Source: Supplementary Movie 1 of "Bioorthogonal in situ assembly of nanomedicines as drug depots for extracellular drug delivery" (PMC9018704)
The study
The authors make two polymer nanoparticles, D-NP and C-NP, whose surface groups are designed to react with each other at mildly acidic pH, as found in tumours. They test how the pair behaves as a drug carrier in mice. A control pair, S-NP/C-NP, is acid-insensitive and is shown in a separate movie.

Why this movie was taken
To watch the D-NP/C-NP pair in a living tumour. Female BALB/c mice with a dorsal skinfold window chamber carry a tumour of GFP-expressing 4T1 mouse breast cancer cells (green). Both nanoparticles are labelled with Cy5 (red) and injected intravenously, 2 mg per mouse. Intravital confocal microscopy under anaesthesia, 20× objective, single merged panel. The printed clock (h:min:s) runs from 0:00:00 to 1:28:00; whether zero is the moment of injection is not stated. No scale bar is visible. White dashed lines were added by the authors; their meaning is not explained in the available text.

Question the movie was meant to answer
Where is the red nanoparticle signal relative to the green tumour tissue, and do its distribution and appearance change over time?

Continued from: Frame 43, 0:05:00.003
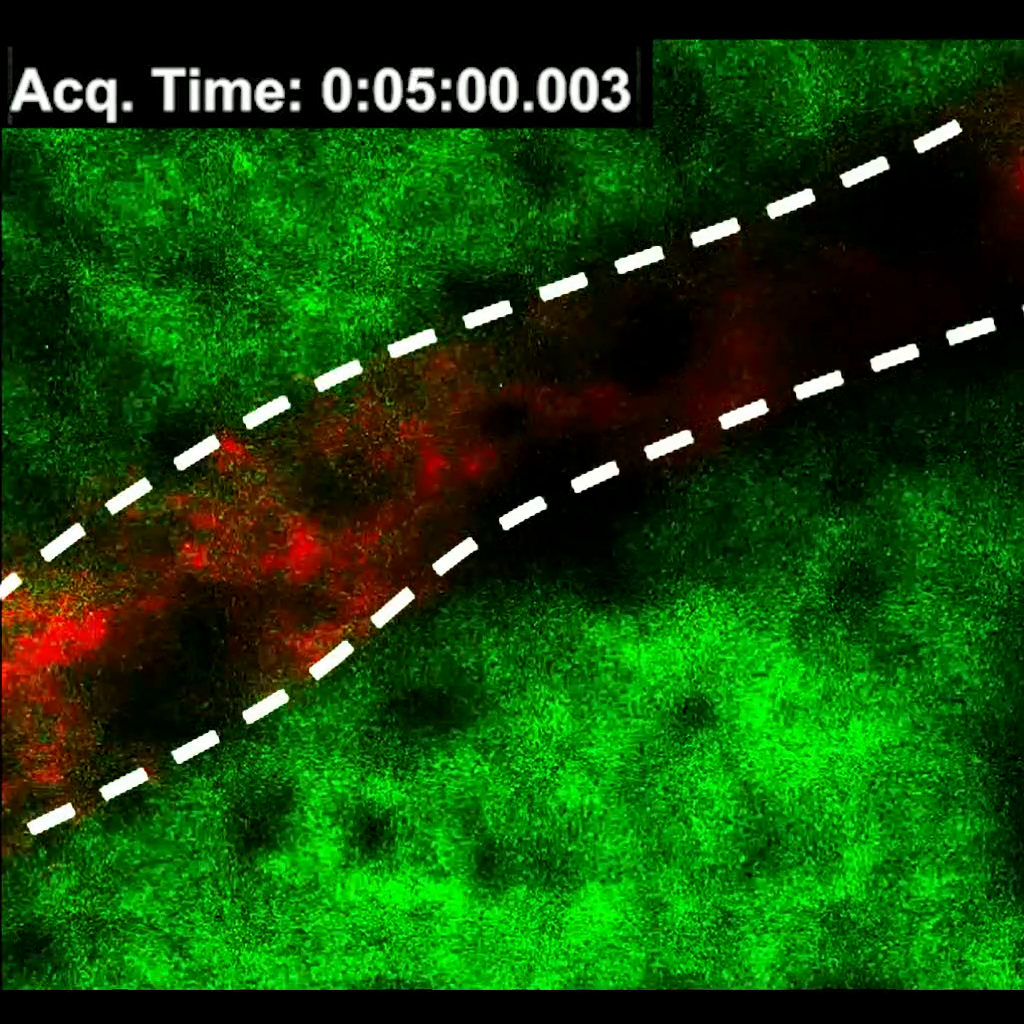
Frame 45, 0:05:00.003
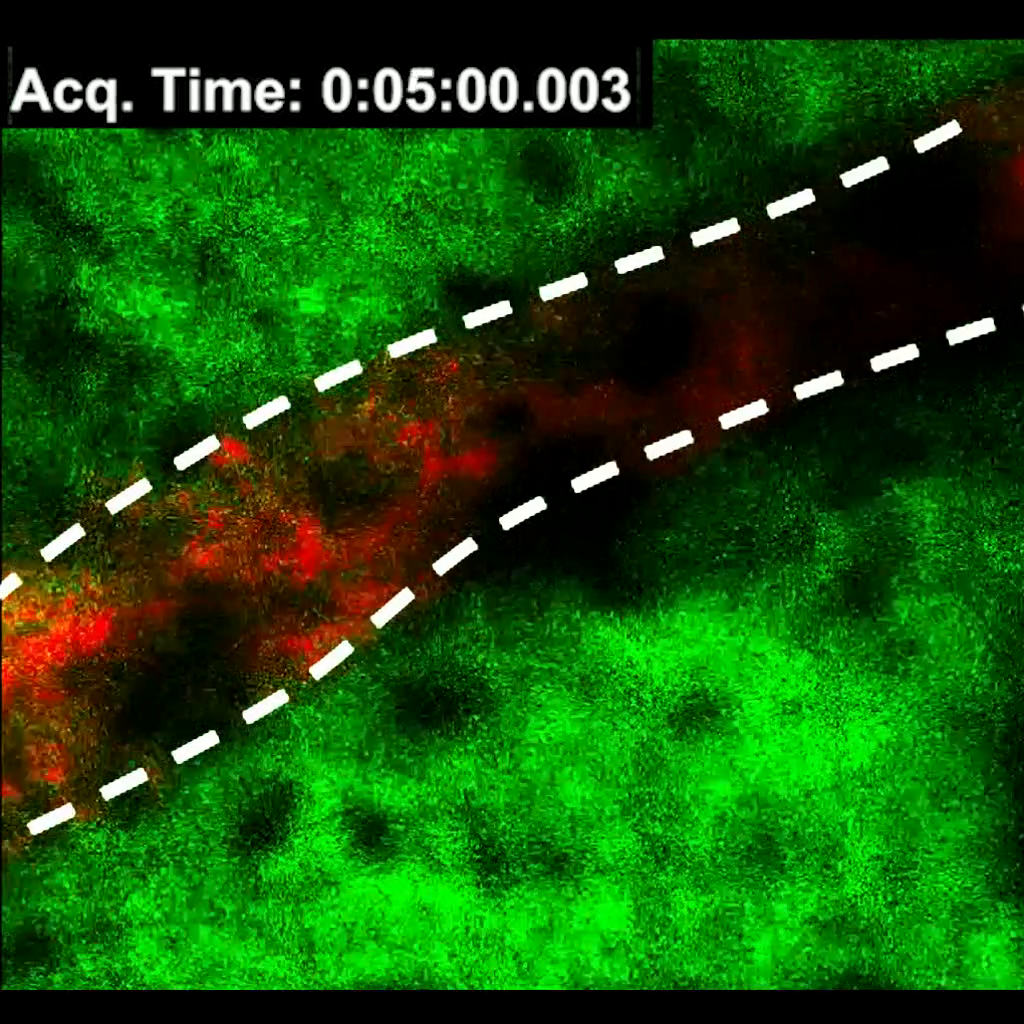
The nanoparticles are still held in the same places along the presumed vessel, and this is a useful test because the GFP tissue's grain has changed, so the scan is probably fresh despite the unchanged clock. The Cy5 spot at the upper wall, the central cluster and the gaps around them all persist, as expected for particles that are bound, taken up or trapped rather than flowing.

The paired patches farther along now look joined into a short streak. That is how D-NP/C-NP assembly might begin, but the GFP signal shifts and brightens in places too, so a slightly different optical section is likelier unless the streak lasts.

The small GFP-negative holes in the tumour masses also lack visible Cy5. They are probably host stromal or immune cells, or matrix; if any are capillaries, they are not visibly receiving carrier.

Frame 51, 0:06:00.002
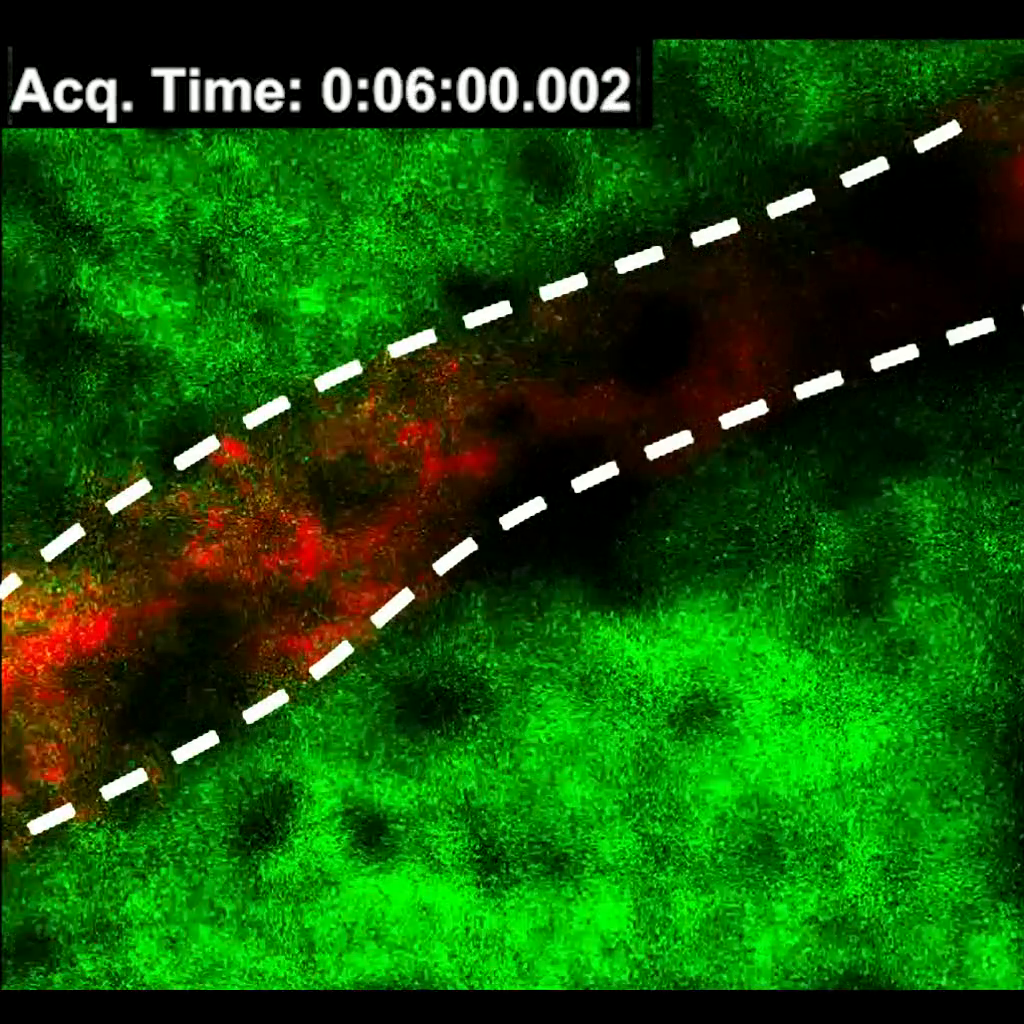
The nanoparticles and tumour show no visible biological change as the clock reaches six minutes. Cy5 keeps the same spot at the upper wall, the same central cluster and the same dark gaps, and the GFP-expressing cells on either side gain no detectable carrier. The fine grain of the GFP tissue is also preserved, so this is probably the previous scan under a new clock label. The short streak formed by the paired patches is still there, but for the same reason its persistence does not count as support for D-NP/C-NP assembly.

The corridor appears to hold Cy5 in two forms: compact bright patches toward one end, and a smoother, dimmer haze farther along. The patches fit held particles, as argued before. The haze could be particles still circulating in plasma, or out-of-focus signal. If it is plasma, it should fade evenly over the coming hour as the carrier clears from blood, while held patches should outlast it.

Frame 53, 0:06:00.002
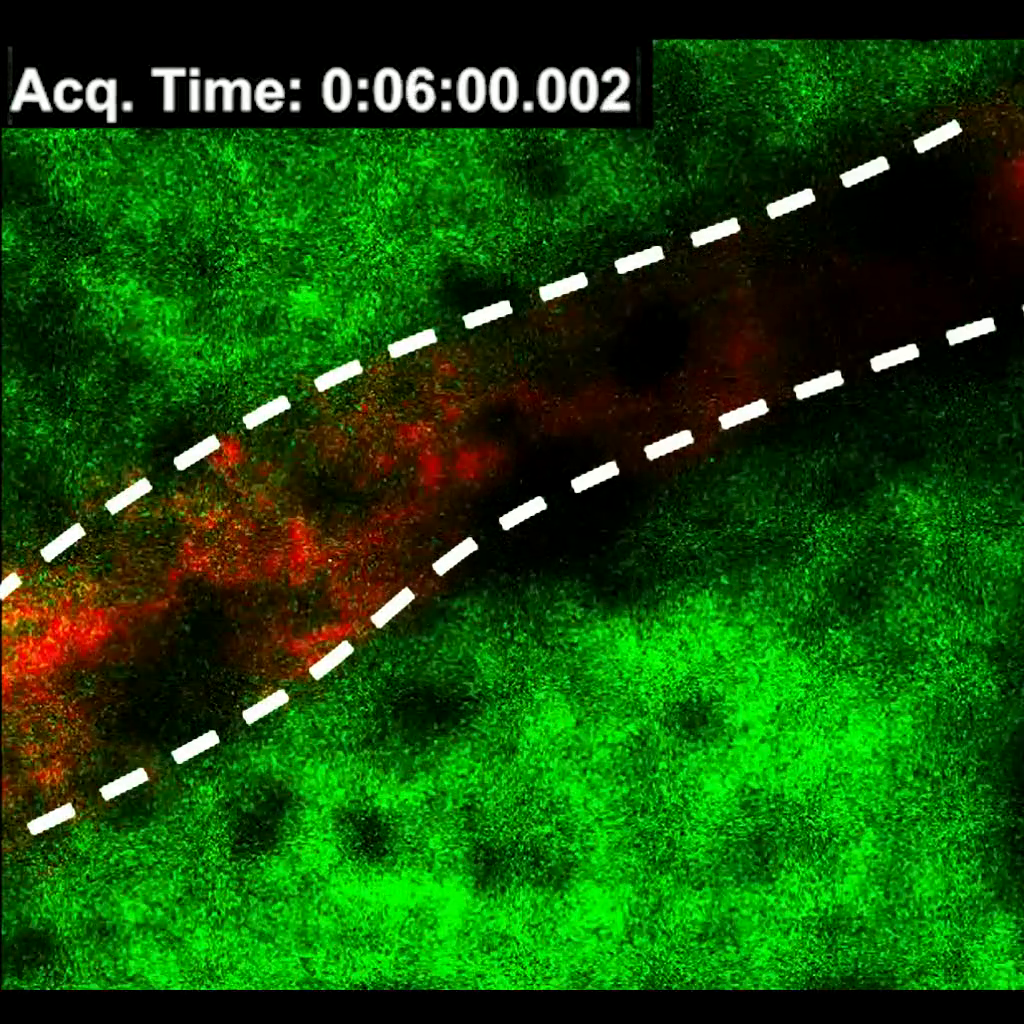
The nanoparticles remain held at the same sites along the presumed vessel, and the possible sign of assembly from 0:05:00 has not lasted. The grain of the GFP tissue has changed, so this is probably a fresh scan, and the short Cy5 streak has separated again into two patches. Cross-linked D-NP and C-NP would be expected to stay joined, so the streak was more likely two neighbouring deposits blurred together by a small focus or tissue shift. The Cy5 spot at the upper wall, the central cluster and the dark gaps all persist, which again favours bound, internalised or trapped particles over flowing ones.

The smoother Cy5 haze farther along looks slightly dimmer, but several compact patches do too. That is not the selective loss expected if plasma were clearing while held particles stayed, and it is within the variation between scans. The GFP-expressing cells on either side still gain no detectable carrier.

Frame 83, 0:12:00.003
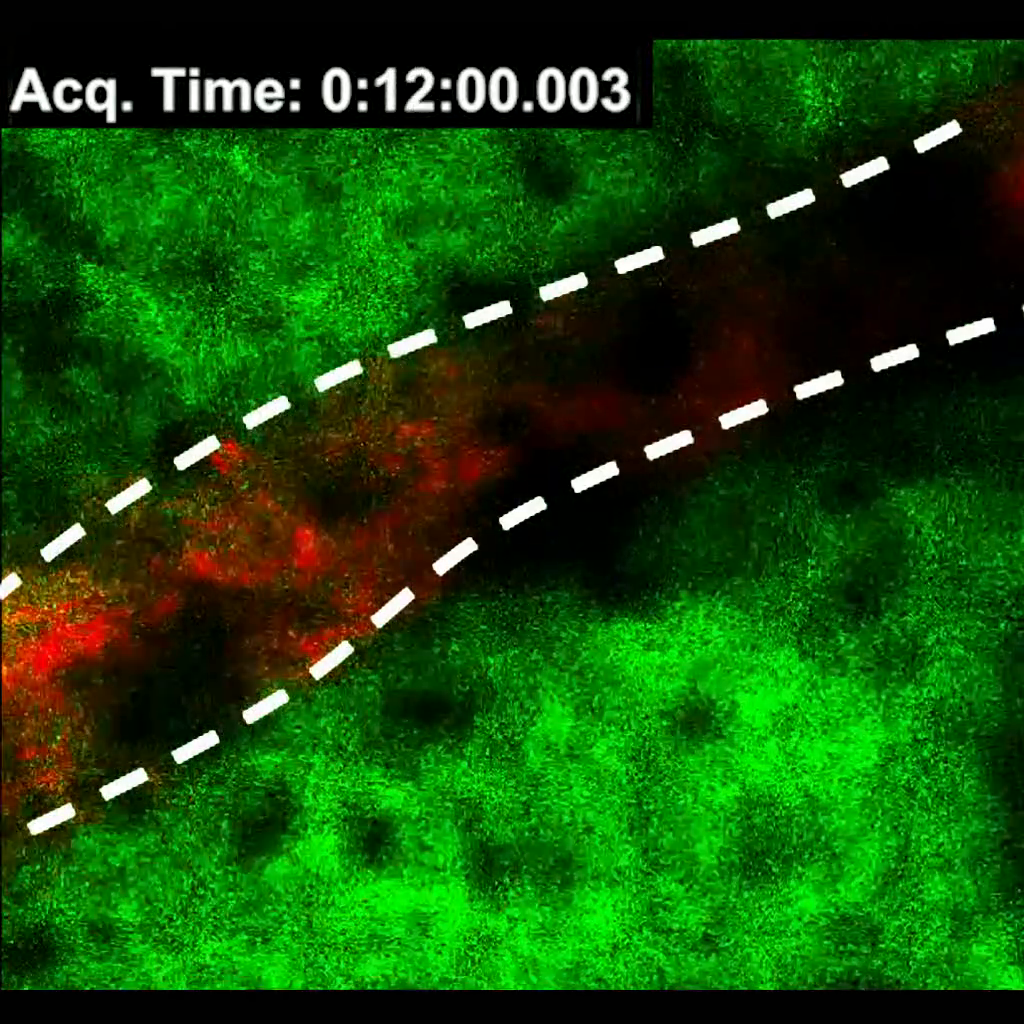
The nanoparticles remain held at the same sites over six minutes and several fresh scans, so the case for retention is now much stronger. The Cy5 spot at the upper wall, the central cluster and the deposits along the lower wall keep their places, and the dark gaps between them stay open. This rules out free flow for the bright patches and makes fast-crawling leukocytes unlikely carriers; in other tumours newly recruited neutrophils move about 9 micrometres a minute, although those within established tumours become nearly sessile (PMC6603174) and cannot be excluded. Vessel-lining cells, resident macrophages, matrix or stagnant blood also remain possible holders.

The dimmer haze farther along also persists without clear fading. If it is plasma, the carrier is clearing slowly, though it could equally be retained or out-of-focus particles. The two paired patches look softer again, but GFP texture changes too, so D-NP/C-NP assembly is still not shown.

No Cy5 front enters the GFP-expressing tumour. Six minutes allows more diffusion than before, so escape is probably slow or halted near the wall, although bright GFP could mask faint Cy5.

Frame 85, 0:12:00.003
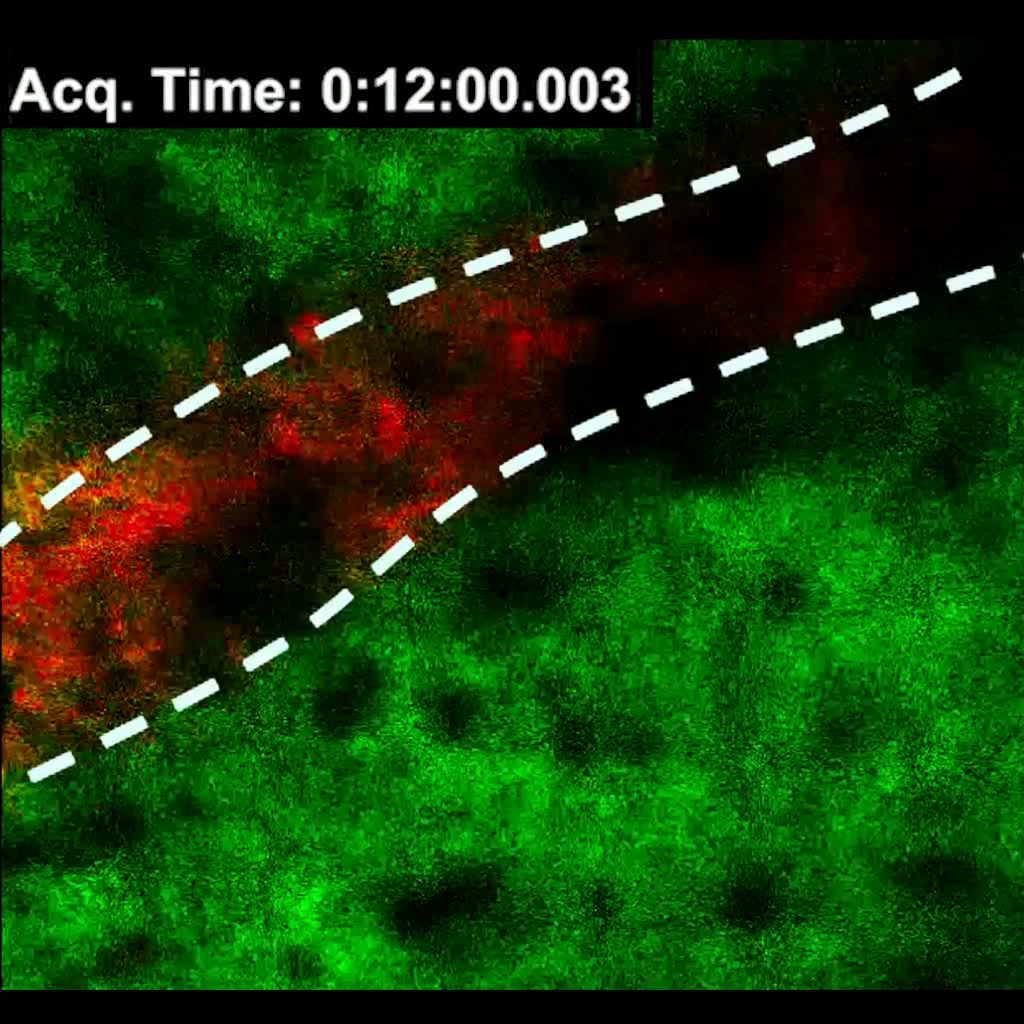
The tumour and its vessel region have moved as one piece, carrying the nanoparticle deposits with them. The Cy5 spot at the upper wall, the central cluster, the dimmer haze and the GFP-negative holes in the tumour all shift by nearly the same distance in the same direction and keep their spacing. This is tissue displacement, probably from an animal or stage movement or refocusing. Because the deposits follow the tissue, it supports particles held by cells, matrix or stagnant blood.

The authors' lines were redrawn by a different amount, so the upper-wall spot now touching its line is not evidence of extravasation. Likewise, the broader Cy5 area, including its GFP overlap at the bright end, partly reflects newly exposed tissue.

The tumour's GFP dims abruptly while much of the Cy5 stays strong. A changed optical section is likelier than sudden tumour-cell loss, so the greater Cy5 contrast shows neither D-NP/C-NP assembly nor delivery. The true interval is uncertain because picture and clock update out of step.

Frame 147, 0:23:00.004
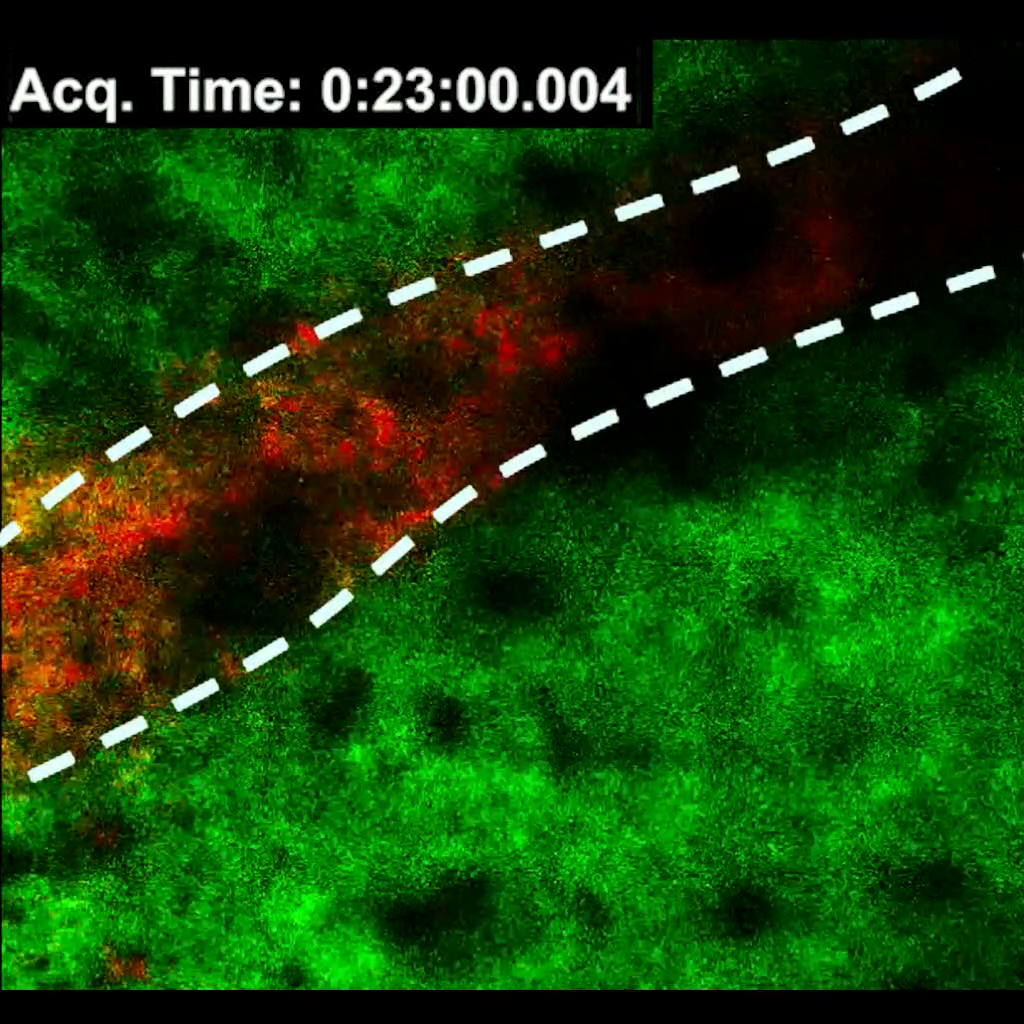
Cy5 nanoparticles are now detectable outside the presumed vessel. They appear in two GFP-poor pockets of tumour below its bright end, one brightening from about 14 minutes and one nearer the wall from about 18, and as a faint patch within GFP-expressing tissue just beyond the lower wall. The pocket order does not fit a simple front diffusing from this wall, and filling over minutes is too slow for a normally perfused capillary. Host phagocytes taking up leaked particles, or leakage from a vessel out of plane, are likelier for the pockets. The farther pocket came into view only with the 0:12 displacement, so its earlier state is unknown.

Slow focus drift onto existing deposits also remains possible, because GFP rises within the corridor's bright end, making its Cy5 overlap look stronger. Most other GFP-poor holes stay dark.

Inside the corridor, the upper-wall spot, central cluster and dimmer haze persist, so the carrier is still retained without obvious clearance. D-NP/C-NP assembly could contribute to this, but the single label cannot show it.

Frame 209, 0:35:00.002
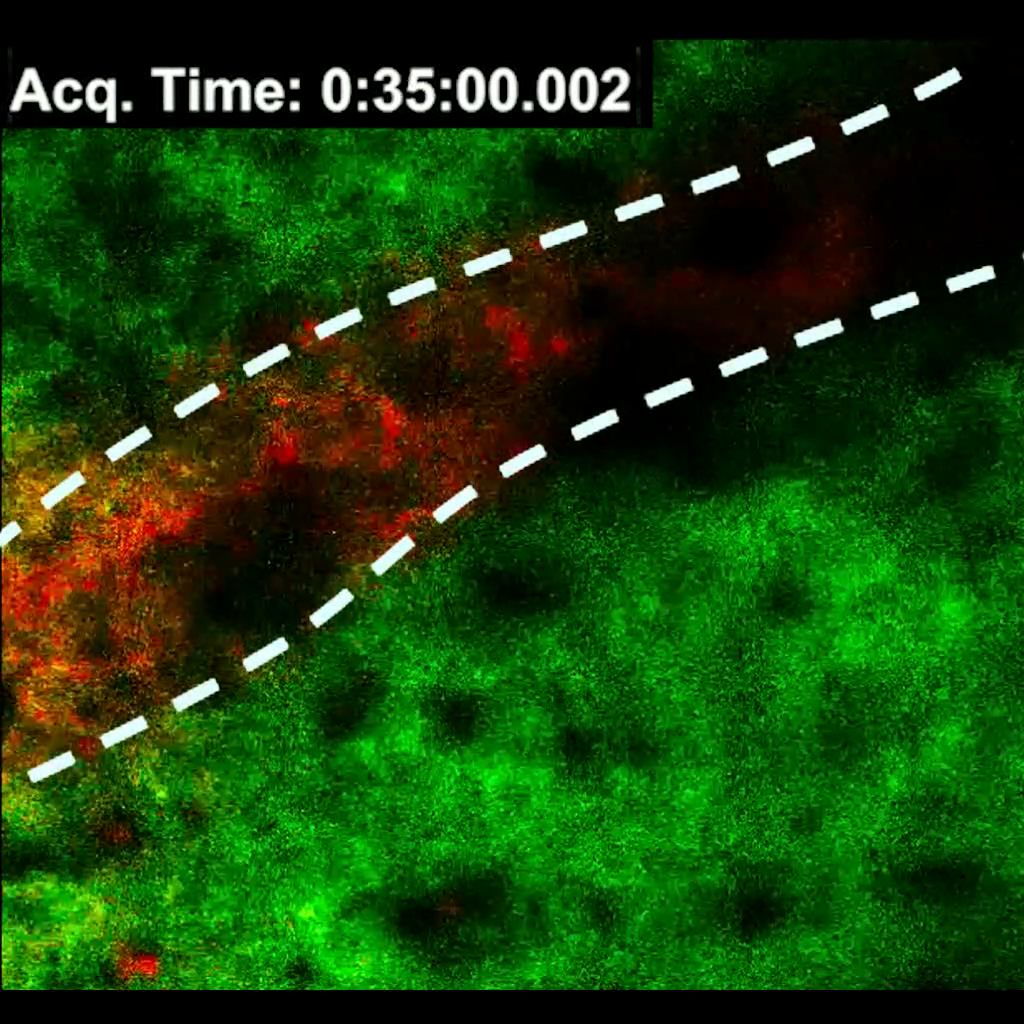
The carrier is entering the tumour tissue next to the presumed vessel's bright end, both as diffuse Cy5 among GFP-expressing cells and as isolated deposits. Beyond the lower wall, diffuse Cy5 roughly doubles between 0:23 and 0:35 while GFP there stays level and distant tumour gains nothing. A general rise in detection, or brighter GFP alone, cannot explain this. Particles seeping through the spaces between tumour cells fit best, though overlap within one optical section does not show uptake and a slow change of depth is not excluded.

The far GFP-poor pocket becomes a compact, bright deposit, the nearer one strengthens more modestly, and by 0:35 a faint trace appears in a larger dark pocket deeper in the tumour. Uptake by host phagocytes or local trapping after leakage would give such spots.

Inside the corridor the main clusters drift slightly with the tissue but persist, and their Cy5 does not brighten overall. The upper-wall spot becomes less visible, mainly because it moves under the drawn line. Continued accumulation is compatible with D-NP/C-NP assembly holding particles in place, but does not demonstrate it.

